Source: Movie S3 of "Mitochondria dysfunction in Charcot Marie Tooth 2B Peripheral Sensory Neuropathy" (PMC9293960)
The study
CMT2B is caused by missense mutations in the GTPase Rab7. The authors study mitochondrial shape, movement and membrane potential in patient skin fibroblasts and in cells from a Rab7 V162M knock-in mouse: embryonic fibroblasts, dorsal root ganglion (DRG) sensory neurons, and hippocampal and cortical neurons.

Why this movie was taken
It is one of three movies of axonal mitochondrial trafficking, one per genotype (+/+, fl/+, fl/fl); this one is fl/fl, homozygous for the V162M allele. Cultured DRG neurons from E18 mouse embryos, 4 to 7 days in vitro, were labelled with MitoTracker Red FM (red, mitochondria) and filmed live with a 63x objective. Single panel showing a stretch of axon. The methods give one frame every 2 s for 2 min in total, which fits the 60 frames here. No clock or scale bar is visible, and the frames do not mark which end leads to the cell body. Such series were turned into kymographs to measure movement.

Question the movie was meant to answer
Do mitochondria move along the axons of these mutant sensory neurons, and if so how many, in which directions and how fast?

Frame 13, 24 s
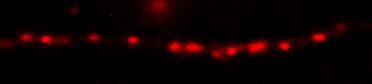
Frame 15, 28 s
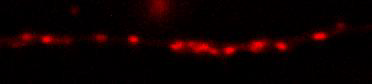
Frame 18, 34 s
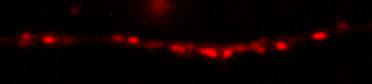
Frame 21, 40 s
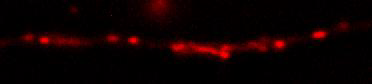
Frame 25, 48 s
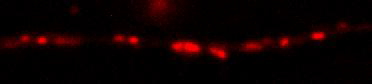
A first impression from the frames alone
One mitochondrion shuttles within a fixed stretch and repeatedly turns at the same places. Seen: after leaving the solitary rod, this mitochondrion does not wander freely. Its outward excursions end at nearly the same position at about 24 s and 84-90 s, with shallower turns at 40 s and 64 s. Its approaches to the rod stop at nearly the same gap, about one body length short, at 34 s, 48-50 s and 118 s. It never reaches the rod, while other dim cargo crosses the same stretch and reaches or passes the rod. The notes describe single reversals but not these shared limits. Known: mitochondria can carry kinesin and dynein together and reverse. Inference: repeated limits for one organelle but not for others suggest an organelle-specific restraint, such as an elastic tether to ER, a lysosome or the rod, rather than a block in the axon or plain tug-of-war. Because V162M Rab7 could prolong lysosome contacts, a leash of this kind deserves a test. With so few turns, chance remains possible, and identity could be lost during crossings.

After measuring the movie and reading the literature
A shuttling mitochondrion shows no proven leash
In one film of a mutant sensory axon, one mitochondrion goes back and forth over about 3 micrometres, but its turning points are not shown to repeat more than chance back-and-forth motion would give, so a leash is neither shown nor ruled out.

What is missing comes first. A leash needs labels for its partner and many organelles per genotype; neither exists here. The evidence is one mitochondrion in one axon. The tests that could be run did not support confinement, though they are weak.

The mitochondrion does shuttle. Followed through all 60 frames, it starts against the solitary rod, parts from it at 22 s, darts to x=93.5, returns to x=118-119 at 34 and 48 s, drifts out to x=92.3 at 92 s, and is still coming back when filming stops. The span is about 3 um by the scale bar of Fig 4a, which shows this axon. Its brightness and upper lane survive two crossings.

The stronger claim, of fixed turning places, holds only for a chosen pair at each end. Three of seven turns fall in mid-range. The stop at 118 s is the end of the film. 'Never reaches the rod' leaves out the first 22 s, when it lay against the rod.

Compared with random walks built from its own steps, its range after departure (p=0.13-0.50), restoring tendency (p=0.23-0.26) and scatter of turns (p=0.36-0.59) are unexceptional. One measure, the MSD ratio over all frames, is borderline (p=0.055-0.076), but that span includes the parked start. The extreme turns match as closely in only 1-3% of walks, a measure chosen after seeing the match; any pair matching on each side occurs in 20%. A strong simulated spring is found 60% of the time at best. The leash is therefore unproved, not disproved.

Passing cargo does not decide it either: it uses a lower lane, so an obstacle in the shuttler's lane remains possible, though none is visible.

A short-range reversal occurs in one of two control movies, fl/+. One suspected in the +/+ movie was not confirmed by fitting, but the +/+ kymograph in Fig 5a shows one. No link to V162M can be drawn. The source text that I searched does not discuss reversals or confinement.

The nearest paper opened, MitoQuant (PMC5084152), already describes direction switching without net travel and attributes it to opposing motors. Ordinary bidirectional motion is my conclusion, and it is an inference. A review reports disturbed mitochondria-lysosome contacts in V162M, so the leash stays plausible but untested. A decisive test needs longer films with ER and lysosome markers, and turning-point criteria fixed beforehand.

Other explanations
1. Organelle-specific elastic tether to ER, lysosome or rod (about 8%). For: bounded for 96 s; matched extreme turns; other dim cargo crosses the stretch. Against: no significant restoring force (p 0.23-0.26), mid-range turns. No marker; untested, not excluded.
2. Limits in its own lane, such as microtubule ends or a neighbouring mitochondrion (about 13%). For: it runs at y 37-39 and crossing cargo lower, so passing cargo does not exclude a block in its lane; stationary mitochondria can slow others (PMC6579510). Against: no visible mitochondrion at the outer limit near x 93 (profile 25-28 grey levels). Microtubules not imaged.
3. Identity swap (about 3%). For: two crossings, 2 s sampling, a 22.6 px jump at f12-13. Against: amplitude and lane are preserved, and the left shoulder of the rod disappears when the mitochondrion leaves.
4. Drift, rod motion or codec (<1% for the large excursions). Drift about 1 px along the axon against 27 px of excursion; compression blocks visible.
5. A V162M effect: cannot be tested with one organelle in one film.

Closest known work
Nearest opened: PMC5084152 (MitoQuant, passages). Axonal mitochondria in cultured neurons switch direction, with a 'dynamic pause' of fast switching and no net displacement, explained by stochastic tug-of-war. Same: back-and-forth motion without net travel. Differs: no test of repeated turning places of one organelle. Left as new: only the unproved idea of organelle-specific limits.
PMC6579510 (zebrafish sensory axons, passages): temporary direction changes, more pausing near stationary mitochondria, places where several mitochondria pause. Differs: not one organelle between two limits, not a Rab7 mutant.
PMC6333918 (passages): Rab7a endosomes dock at mitochondria; CMT2B mutants alter LysoTracker vesicle movement. Differs: lysosomal vesicles, no leash on mitochondria.
PMC11772484 (review, passages): says V162M impairs regulation of mitochondria-lysosome contacts and lowers mitochondrial network motility, citing Wong 2023. PMC10622892 (Wong 2023) could not be opened; contents not checked.
PMC10662051 (search abstract only, not opened): reversals arise with dynein and kinesin alone.

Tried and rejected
Range, ADF, MSD and all-turn scatter tests: none significant, lowest p 0.055 (MSD, all frames). Coincidence of extreme turns 1-3%, post hoc; widened to any pair 20%. No visible landmark at the outer limit. Corrected after the check: my first draft counted a +/+ movie reversal; fitting did not confirm it, so the control count falls from 2 of 2 to 1 of 2. The early fl/+ episode (f3-17) was not followed, as the fit locked on to a stationary neighbour. Peak-following at main x 143 and 170 also locked on wrong peaks and was discarded. Drift and codec rejected as cause. Ten literature searches found no report of one axonal mitochondrion turning repeatedly at two fixed places; limited to title and abstract matching.

